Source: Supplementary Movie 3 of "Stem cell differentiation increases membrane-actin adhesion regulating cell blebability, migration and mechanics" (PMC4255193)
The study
The authors compare human bone marrow mesenchymal stem cells with the same cells after chondrogenic differentiation (7 days with TGF-β3). They ask how firmly the cell membrane is held to the underlying actin cortex, and how this relates to cell mechanics.

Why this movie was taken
It is one of five example movies of cells responding to micropipette aspiration. A single trypsin-detached cell in suspension is held at the mouth of a glass micropipette (inner diameter about 7–8 µm, coated to reduce friction and adhesion), here entering from the right. A step suction pressure of 7.7 cm of water (0.755 kPa) is applied and part of the cell is drawn inside. Imaging is brightfield with no fluorescent marker, at room temperature, on a 63x objective; single panel. The methods give one image every 2 s over 180 s, which fits the 92 frames, but no clock or scale bar is printed. Whether this cell is undifferentiated or differentiated is not stated.

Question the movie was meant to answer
How does the portion of the cell inside the pipette advance and change shape under constant suction, and does its membrane stay attached to the cortex?

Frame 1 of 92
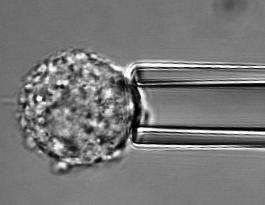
This human mesenchymal stem cell, freed from its substrate by trypsin, has lost its stress fibres' anchorage and rounded up, so its surface mechanics now rest largely on the cortex, a thin actin-myosin shell beneath the plasma membrane. In cells generally, linkers such as ezrin, radixin and moesin tie membrane to cortex, while myosin tension in the shell pressurises the cytoplasm. Folds and microvilli hold spare membrane.

Suction tests both layers. If the links hold, membrane and cortex should creep into the pipette together as a viscoelastic body; if they fail, cytosol should push bare membrane ahead as a clear, rounded bleb, leaving the cortex behind.

At present the cell is barely deformed. Judged against the 7–8 µm bore, it is roughly 18–20 µm across and nearly spherical, with only a shallow cap, shorter than the pipette radius, bulging into the mouth. The cell appears to close off the opening, as suction requires. Its rough outline suggests folded reserve membrane, and its cytoplasm is packed with granules, probably vesicles and other organelles. A small knob on the free surface, away from the pipette, may be a pre-existing bleb. Brightfield cannot show the cortex directly, so whether the cap's membrane is still attached remains open.

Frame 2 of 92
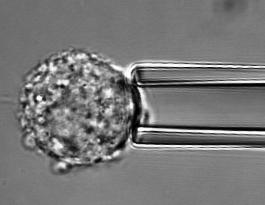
The cell is holding its shape: over these roughly 2 s the cap in the pipette mouth neither advances nor rounds up, and the granules in the cell body keep their positions, so no measurable cytoplasm has flowed toward the opening. The cap remains lopsided, reaching slightly further along one wall, perhaps because the cell sits unevenly on the rim or its surface is folded there.

A soft, viscoelastic cell usually jumps inward within a second or so of a pressure step and then creeps. Seeing neither suggests that the full 0.755 kPa has probably not yet acted and that these frames show the resting, sealed state. Alternatively, cortical tension could be balancing the load while the cap is still shallow; without a pressure readout, the frames cannot separate these. Nothing here indicates that membrane has peeled from cortex. The small knob on the free surface also persists unchanged, so it is not an actively growing bleb over this interval.

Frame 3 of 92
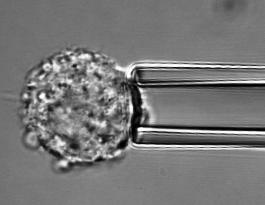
The cell is probably beginning to take up load: its body has been drawn slightly toward the pipette, but almost none of it has entered. Judged against the bore, the rear surface and many granules have moved roughly 0.3–0.8 µm toward the mouth, some rear granules further than those near the front, while the cap tip has barely advanced. So the body has flattened a little against the rim rather than flowing in, as expected if the cortex and the granular cytoplasm behind it resist together. A small roll or focus shift could contribute, because the granules do not move uniformly.

The cap stays short, rough and lopsided, with no smooth, clear dome ahead of it, so nothing suggests membrane has peeled from cortex. On the rear flank, a second knob now has a rounder outline. It may be a small bleb filling under raised internal pressure, but it was already faintly present and may simply have come into focus. The first knob persists.

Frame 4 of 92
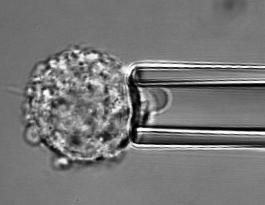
The cell's membrane has probably torn free of its cortex at one spot inside the pipette, and a bleb has inflated there. Within one 2 s interval a smooth, clear, rounded dome roughly 4 µm wide has pushed about 3 µm beyond the previous tip. It holds no visible granules, while the rough, granular cap behind it has advanced much less. That is what is expected when cytosol filters through or past a cortex that holds back organelles, driven by suction added to the cell's own pressure.

The bleb fills only part of the bore and arises beside the part of the cap that had reached furthest, so detachment appears local, perhaps where linkers were sparse or the cortex was thin or broken. Unfolding reserve membrane could supply its surface. A very thin cortex moving with the membrane would look similar, so detachment remains an inference.

The rear has shifted slightly further toward the mouth, consistent with suction now acting. Both older knobs persist.

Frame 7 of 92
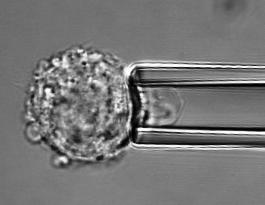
The bleb is spreading sideways to span nearly the whole bore, and granular cytoplasm is now following it in. After the initial burst, its tip advances more slowly and fairly steadily, about 2–2.5 µm over some 6 s. Widening comes first: the dome reaches across the pipette while still mostly clear, so membrane has probably peeled sideways from the original weak spot, or reserve folds have opened out.

Granules then appear from the base, mainly on the side opposite the first bleb, and now fill much of the projection behind a thin clear front. The cortex at the base has therefore probably torn or been pushed forward, no longer holding organelles back.

A second faint contour has appeared just inside the tip. It could be a new cortex assembling, with membrane lifting ahead of it, or overlapping edges at different depths; brightfield cannot decide. The cell's rear has moved only slightly inward, and both rear knobs persist, so the deformation remains concentrated in the pipette.

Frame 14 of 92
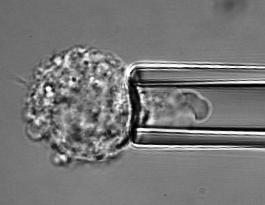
The cell is now advancing by repeated blebbing, each new bleb opening at a different part of the front. A lobe first bulges along one wall, beside the earlier dome, and moves ahead by about 1 µm before slowing. Some 6 s later a smooth, clear bleb bursts from the front on the opposite side, then spreads sideways across the bore. The tip has gained about 5 µm over 14 s, faster during this last burst, so the steady creep I described at frame 7 has given way to steps.

The clear crescent at the tip is separated from the grainy cytoplasm by a sharp inner boundary, part of which lies about where the previous lobe's front stood. That boundary is probably cortex, left behind or newly assembled, from which membrane has peeled again; unlabelled actin cannot confirm this. Slowing between bursts fits cortex rebuilding, or local reserve membrane running short.

Granules fill the projection behind it, while the cell body and rear knobs barely change.

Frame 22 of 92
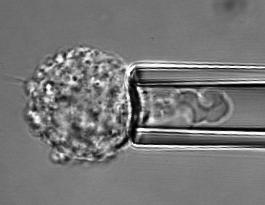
The cell adds another bleb, but this one starts as a narrow outgrowth. Over about 4 s, the tip breaks out beside one wall through a neck much narrower than the bore, gaining roughly 3 µm. The bleb then rounds up and spreads sideways to span most of the pipette within another 4 s or so. Such a neck suggests a small breach, with cytosol pushing membrane through it before peeling or unfolding widens the base.

The tip then stalls for the remaining 6 s or so despite steady suction, probably because new cortex, spent membrane reserve or stronger attachment now resists it. The granular cytoplasm's front stays almost where it was, so organelles remain held back while clear fluid fills two successive compartments, separated by a thin contour that resembles the old front, left behind as a cortical scar.

The stall at the tip does not mean the front has gone quiet. In the last 2 s a new rounded contour, already about 3 µm across, bulges out from the notch where the two lobes meet one wall. It is probably another lobe starting from the flank of the projection, either a bleb lying above or below the previous one or cytoplasm breaking in through the old scar.

One rear knob flattens, consistent with bleb retraction, though focus could contribute; the other persists.

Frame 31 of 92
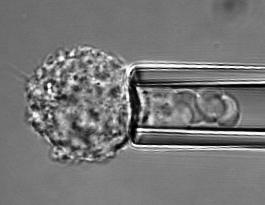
The cell pushes out one more lobe from the flank of its front, and only then does the tip step forward again. Within about 4 s the rounded contour that began at the notch swells to roughly 5 µm across, sweeping through the area of the clear compartment until it meets the tip. The thin contour of the old front disappears as it passes, and mottled material shows inside it. This is too fast for relaxation of a passive scar. It fits either a bleb spreading over the side of the previous one at another depth, or cytoplasm bursting through a breach in the old cortex; brightfield cannot separate them. Its outline then stays as a round compartment.

The tip holds for the first 6 s or so, while the lobe expands, then gains about 1–1.5 µm within roughly 6 s. The new bleb starts as a small clear crescent where the lobe met the tip and spreads toward one wall, with a sharp inner arc left behind it, as expected if membrane has again lifted from a cortex that stays in place. The tip barely moves for the last 6 s, so membrane is probably becoming harder to peel or local reserve is running short.

The granular front hardly advances, so most organelles remain held back. The cell body barely changes, meaning these steps needed little volume from it.

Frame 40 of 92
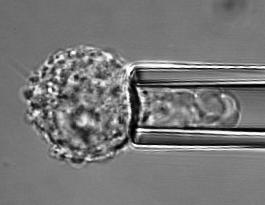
The cell stops extending into the pipette but reorganises behind its tip: old cortical scars are probably being dismantled while a newly built cortex holds the front. The tip gains no more than about 0.2 µm in 18 s under suction. Meanwhile the rounded boundary at the front of the granular cytoplasm persists for about 12 s, then fades and breaks up, and grainy material reaches toward the next contour. That arc and the outline of the round compartment also become fainter and fragmented. In other blebbing cells, actin left behind by detached membrane disassembles over tens of seconds, which would fit, although tearing, folding or a slight focus change could contribute.

Outside the pipette, a rounded knob swells from the rear surface early in the interval and persists, and a small clear bleb later appears on the flank. Both suggest local weakening of cortex or linkers, with internal pressure pushing membrane outward even without direct suction. The overall body size barely changes.

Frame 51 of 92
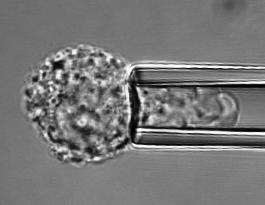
The cell's front has all but stopped, while its interior continues to remodel and begins to draw back. The tip does not advance in these 22 s; it slips back by about 0.2 µm, extending the arrest to some 40 s. The contours behind it shift more, roughly 0.4–0.5 µm toward the cell body, while material just inside the pipette mouth stays in place. So suction is now balanced, probably by a rebuilt, membrane-linked cortex and limited spare membrane, and the network inside the projection may be starting to shorten. An elastic cell at equilibrium would also stop, but this displacement argues against a static state.

The outline of the round compartment remains recognisable for most of this interval, then loses part of its border toward one wall, while dark granular material becomes more evident behind it. That could reflect slow disassembly with some organelle mixing, though slight focus drift could contribute. The arc just behind the tip persists in a more hooked form, so the newest separated layer has not been cleared.

Outside, the rear outline becomes smoother, consistent with small protrusions retracting. A dark body appears beneath the surface around halfway through and persists, perhaps a vesicle moving into focus. Body size barely changes, so there is no sign of substantial further inflow.

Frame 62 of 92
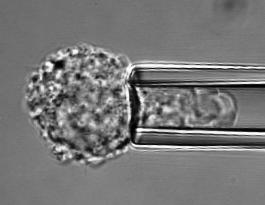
The cell's front is now slowly giving ground against suction. The tip recedes steadily through these 22 s, by roughly 0.4 µm, and the contours behind it move back by about as much while material at the pipette mouth stays put, so the projection as a whole is shortening. This fits myosin tightening a cortex rebuilt beneath the tip membrane, as is proposed for retracting blebs elsewhere (PMC4632591); a slow loss of pressure could also explain it. A focus change is unlikely to move all these features together. Simple viscoelastic creep at constant load would not reverse.

The round compartment's outline remains recognisable, most clearly along one wall, so this boundary has not been cleared. The hooked arc behind the tip also persists, and granular cytoplasm still stops largely behind the compartment.

Outside, a small clear bleb rises beside the pipette mouth, and another low bulge appears on the flank, suggesting membrane-cortex attachment still fails locally where suction does not act directly.

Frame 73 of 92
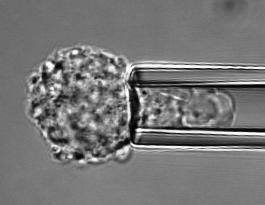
The cell keeps yielding at its front while a new bleb opens next to the pipette mouth, on the side opposite the earlier small one. There, a low bulge on the flank swells over some 14 s into a rounded, clear bleb about 2.5–3 µm wide, probably where cortex or linkers are weak. Internal pressure may be finding an easier outlet here than along the projection, although the bleb's volume is small.

The tip recedes by nearly another 0.5 µm, again smoothly, and the compartment and the hooked arc move back by a similar amount. Such coordinated shortening strengthens the case for slow contraction of a rebuilt cortex and the network behind it; a slow pressure loss remains possible. The round compartment's rear border becomes sharper near one wall, with granular cytoplasm still largely behind it. A few dark granules now lie within the compartment, so its boundary may not be a complete barrier. The hooked arc persists, and the rear surface is slightly smoother.

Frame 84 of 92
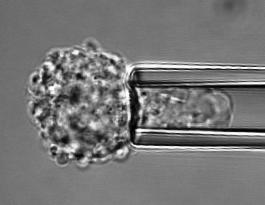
The cell now blebs more widely over its unaspirated surface while its front in the pipette slips back, as expected if cortical contraction is raising internal pressure and membrane is giving way at the weakest sites. Clear blebs round up along the rear flank within about the first 4–8 s. Another then emerges on the opposite flank and grows to roughly 2 µm, while the larger bleb beside the mouth persists. Their appearance on both sides makes a focus change alone unlikely, although general stress after detachment could also weaken the cortex.

The tip recedes by about 0.45 µm, bringing the total since frame 51 to roughly 1.3 µm at a nearly constant 0.02 µm/s. Slow retraction is therefore well supported, but what drives it is not: pressure drift remains possible.

Inside the projection, the round compartment's rear border fades over the last 8 s or so, leaving faintly grainy material continuous up to the hooked arc. The boundary may be breaking down, but this contour has faded before and returned, so defocus or folding remains plausible.

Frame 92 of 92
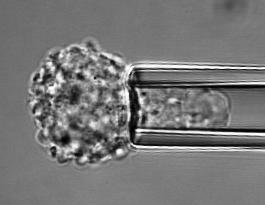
The cell ends the movie still drawing back at its front and failing locally elsewhere. On the rear flank, a clear, granule-free bleb springs from a small existing bump within about 4 s, reaching roughly 2 µm, then broadens more slowly to nearly 3 µm. This fast-then-slow growth resembles the first bleb in the pipette but occurs without direct suction, so internal pressure, probably from myosin tension, is likely to be driving it through a weak patch of cortex or linkers.

The tip recedes by about another 0.35 µm, and the contours behind it shift back similarly, which suggests contraction along the projection; pressure drift is still not excluded. The hooked arc becomes faint, while a transverse contour near the compartment's rear border is again discernible, so scar clearance remains unproven.

Overall, the projection advanced in bursts, stalled, then partly retracted. This points to repeated membrane-cortex detachment followed by probable cortical repair, rather than simple viscoelastic creep.

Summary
This rounded stem cell resists suction with an actin-myosin cortex linked to its plasma membrane; internal pressure and suction push outward against both. For about 4 s it barely deformed. At about 6 s a clear, granule-free bleb burst from a local spot in the pipette, probably where membrane tore from cortex. It widened across the bore, and granular cytoplasm followed by about 12 s. Until about 55 s the cell advanced in steps: new blebs broke out at different parts of the front, spread and slowed. One, at about 42–48 s, swelled from the flank of the projection through the clear compartment before the tip stepped forward again. The nested contours left behind are probably old fronts and outlines of such lobes. The projection reached roughly 18–19 µm, with the rear drawn in by only 1–2 µm.

From about 60 to 90 s the tip nearly stalled, probably because cortex had rebuilt and spare membrane was limited. It then receded steadily, by almost 2 µm at 182 s, while blebs multiplied on the unaspirated surface. This fits rising contraction, although pressure drift remains possible.

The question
Partly answered. Under suction the projection advances in bursts, arrests and slips back; it does not creep smoothly. Its front changes from a shallow rough cap (frame 1) to a small clear dome (frame 4), then to a bore-wide projection divided by arcs (frames 7–31), and finally to a blunter, grainier one (frames 62–92). The membrane probably does not stay attached: clear domes outrun granules at frames 4, 14 and 22, and frame 31 shows a sharp inner contour behind a clear crescent. The authors' caption likewise calls this continuous multidirectional blebbing. In other aspirated hMSCs with labelled actin, membrane left the cortex, a new cortex formed at the bleb front, and the cycle repeated (PMC4769141); the later stall here suggests the same repair. Without labels in this cell, detachment and repair remain inferences. In that work about 85% of undifferentiated but only 20% of differentiated cells blebbed, yet one cell of unstated type cannot show how differentiation matters.

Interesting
First, the tip retracts despite nominally steady suction (frames 51–92), and the inner contours move back with it while material at the pipette mouth stays put. Myosin may be contracting a rebuilt cortex. The fronts in the study's smoothly aspirated and single-bleb movies do not fall back, and some aspirated chondrocytes retract after elongating (PMC4769095). I am confident of the retraction, moderately of the cause; logging pressure while inhibiting myosin with blebbistatin would test it.

Second, the inner contours separate clear fluid from organelles at frame 22, but by frame 92 they are faint and grainy material lies close to the tip. Old cortex may act as a sieve that later disassembles. I am fairly confident of the early sieving, less so of clearance, because contours faded and returned. Imaging LifeAct with a membrane marker, with and without the actin stabiliser jasplakinolide, would help.

Third, blebs become common outside the pipette late on (frames 73–92). Local suction may trigger cell-wide contraction, or the cell may be deteriorating after detachment. I am confident of the blebbing but unsure of its cause. Comparing held cells without suction, imaging RhoA activity and calcium, and adding a viability dye would separate these.

